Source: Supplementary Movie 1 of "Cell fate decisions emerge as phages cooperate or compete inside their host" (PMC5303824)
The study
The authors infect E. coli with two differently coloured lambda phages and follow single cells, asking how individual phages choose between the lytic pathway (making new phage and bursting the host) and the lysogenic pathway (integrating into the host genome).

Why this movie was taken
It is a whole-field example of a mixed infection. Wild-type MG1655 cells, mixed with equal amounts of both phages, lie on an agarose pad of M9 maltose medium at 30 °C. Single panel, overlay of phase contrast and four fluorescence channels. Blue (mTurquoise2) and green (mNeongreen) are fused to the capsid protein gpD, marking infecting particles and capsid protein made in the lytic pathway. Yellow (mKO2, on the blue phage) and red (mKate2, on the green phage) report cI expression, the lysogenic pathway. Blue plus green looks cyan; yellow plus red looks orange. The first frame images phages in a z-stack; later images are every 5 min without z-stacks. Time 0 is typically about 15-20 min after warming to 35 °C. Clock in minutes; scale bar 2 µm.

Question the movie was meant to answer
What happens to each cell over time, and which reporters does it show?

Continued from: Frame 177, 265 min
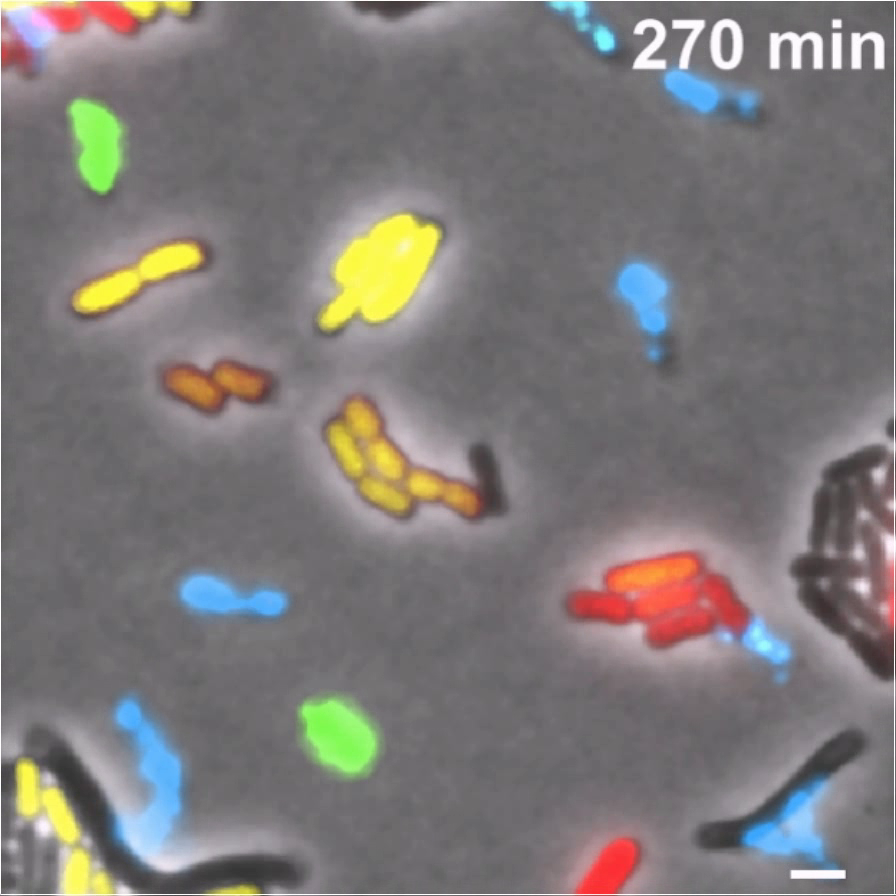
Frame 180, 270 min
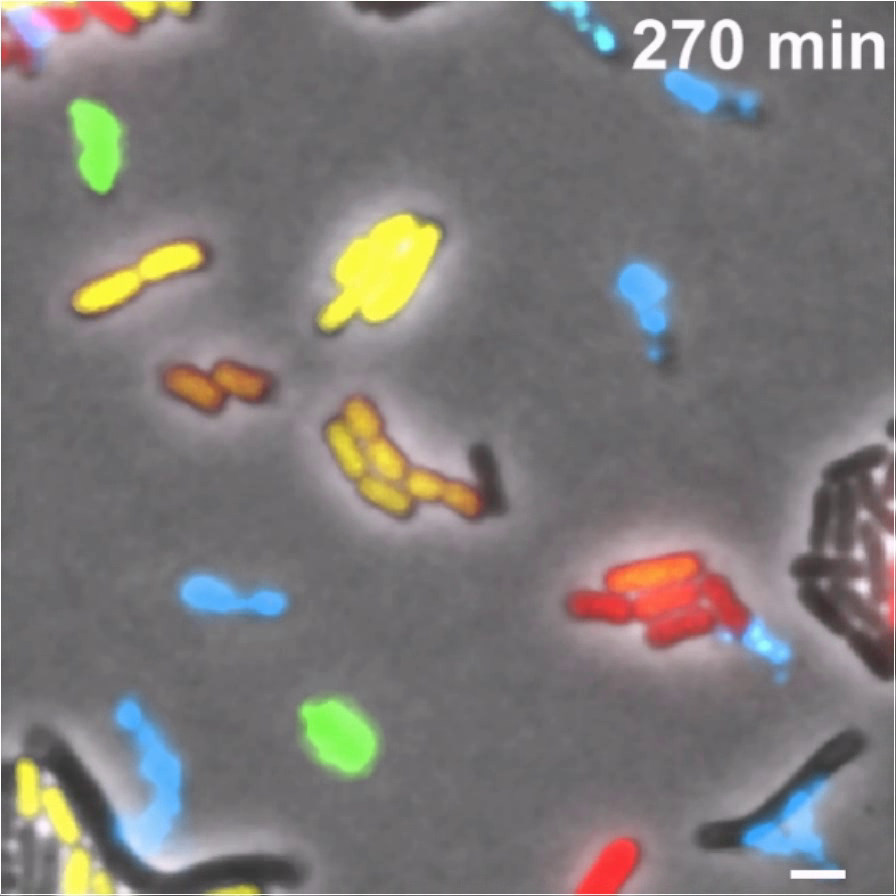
The infected cells do not advance over this interval: the movie's clock reads 270 min throughout and no rod grows, divides or lyses, so this is the last time point held on screen. The stillness therefore says nothing about growth arrest or reporter stability.

In full view, the end state shows two reporter-marked fates. Lytic cells remain as ghosts retaining mNeongreen-gpD, mTurquoise2-gpD or both, while cI-expressing cells have become families carrying mKO2, mKate2 or both. Two intact rods, the static central one and the long one beside the V-shaped ghost, show neither, so their infection outcome is unknown. Co-infecting phages thus sometimes shared a pathway, though often with unequal output. Saturated display and unequal fluorophore maturation mean that a single visible reporter does not prove that only one phage contributed.

Inherited cI reporter in dividing cells fits lysogeny, probably with repressor keeping lytic genes off, but integration was never imaged. The differing mKO2 among mKate2 sisters still leaves open which phage genomes each descendant kept.

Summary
Lambda DNA in E. coli can drive late genes, capsid assembly and lysis, or CII-activated cI expression and repression. At 0 min on the movie's clock, only incoming gpD-labelled capsids were visible, and no reporter had appeared by 20 min. New mNeongreen-gpD foci appeared from 35 min and the cI reporter mKate2 from about 40 min, with mKO2 detected from about 90 min. Lytic cells accumulated visible gpD for very different periods, from about 20 to 125 min. Lysis ran from 80-85 min to 170-175 min, leaving ghosts that kept gpD. cI-expressing cells divided repeatedly and passed on their reporters, and four lineages revealed mKO2 beside mKate2, at about 90, 160-165, 185-200 and 190 min.

Cells with several bound particles mostly took the cI path, while most lytic cells had few or none evident. This fits the known effect of phage number on CII, although one lytic cell carried both phage types. Inherited cI reporter fits lysogeny, but integration and new virions were not shown directly.

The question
The movie answers this clearly for most fully visible cells, and only partly for the contributions of individual phages. The 131 and 229 min frames (clock 105 and 225 min) show the divergence. Among lytic cells, two displayed mNeongreen-gpD, five mainly mTurquoise2-gpD, and two both, including one cut by the top edge. Among survivors, one central family shows mKO2, three show both cI reporters, and the strong mKate2 family includes members with added mKO2. The lower-edge cell shows mKate2. A short rod and the long rod of the V-shaped pair stay reporter-negative. No fully visible cell clearly shows both gpD and cI expression. In the paper's example of a mixed lysogen (Supplementary Movie 2), mKate2 also appears before mKO2, so reporter order is a poor guide to which phage expressed cI first. Saturation, maturation delays and cropped edge colonies limit the rest.

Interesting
The static reporter-negative rod is, by position, the central cell most heavily loaded with particles at 0 min. It stays near 3 µm from the first minutes, while most neighbours lengthened by roughly 15-30% in the first hour. High phage dose may have damaged its envelope or arrested it in abortive infection; other work finds that more infecting phage slow elongation (PMC4126663). My confidence is moderate for the association and low for the cause. Varying dose, with DNA-ejection labelling and membrane-potential dyes, would test this.

Capsid and reporter often disagree. The mKate2 founder showed only an mTurquoise2 particle, and a cell with an mNeongreen particle became mTurquoise2-lytic. Unseen or later-arriving phages are likely. The mismatch is fairly certain, its cause less so. Tagging each phage's DNA, with single-colour infections as controls, would separate missed phages from crosstalk.

Two reporter-negative rods become long without visible division, to roughly 7 µm beside the V-shaped ghost and roughly 13 µm at the lower edge, where the rod had an mNeongreen particle. cI-expressing cells divide when shorter, at about 4-6 µm. Lambda Kil, which blocks FtsZ ring assembly (PMC3961180), or SOS could block division. The elongation is clear, the cause a guess. FtsZ and SOS reporters with kil-deleted phage would distinguish them.

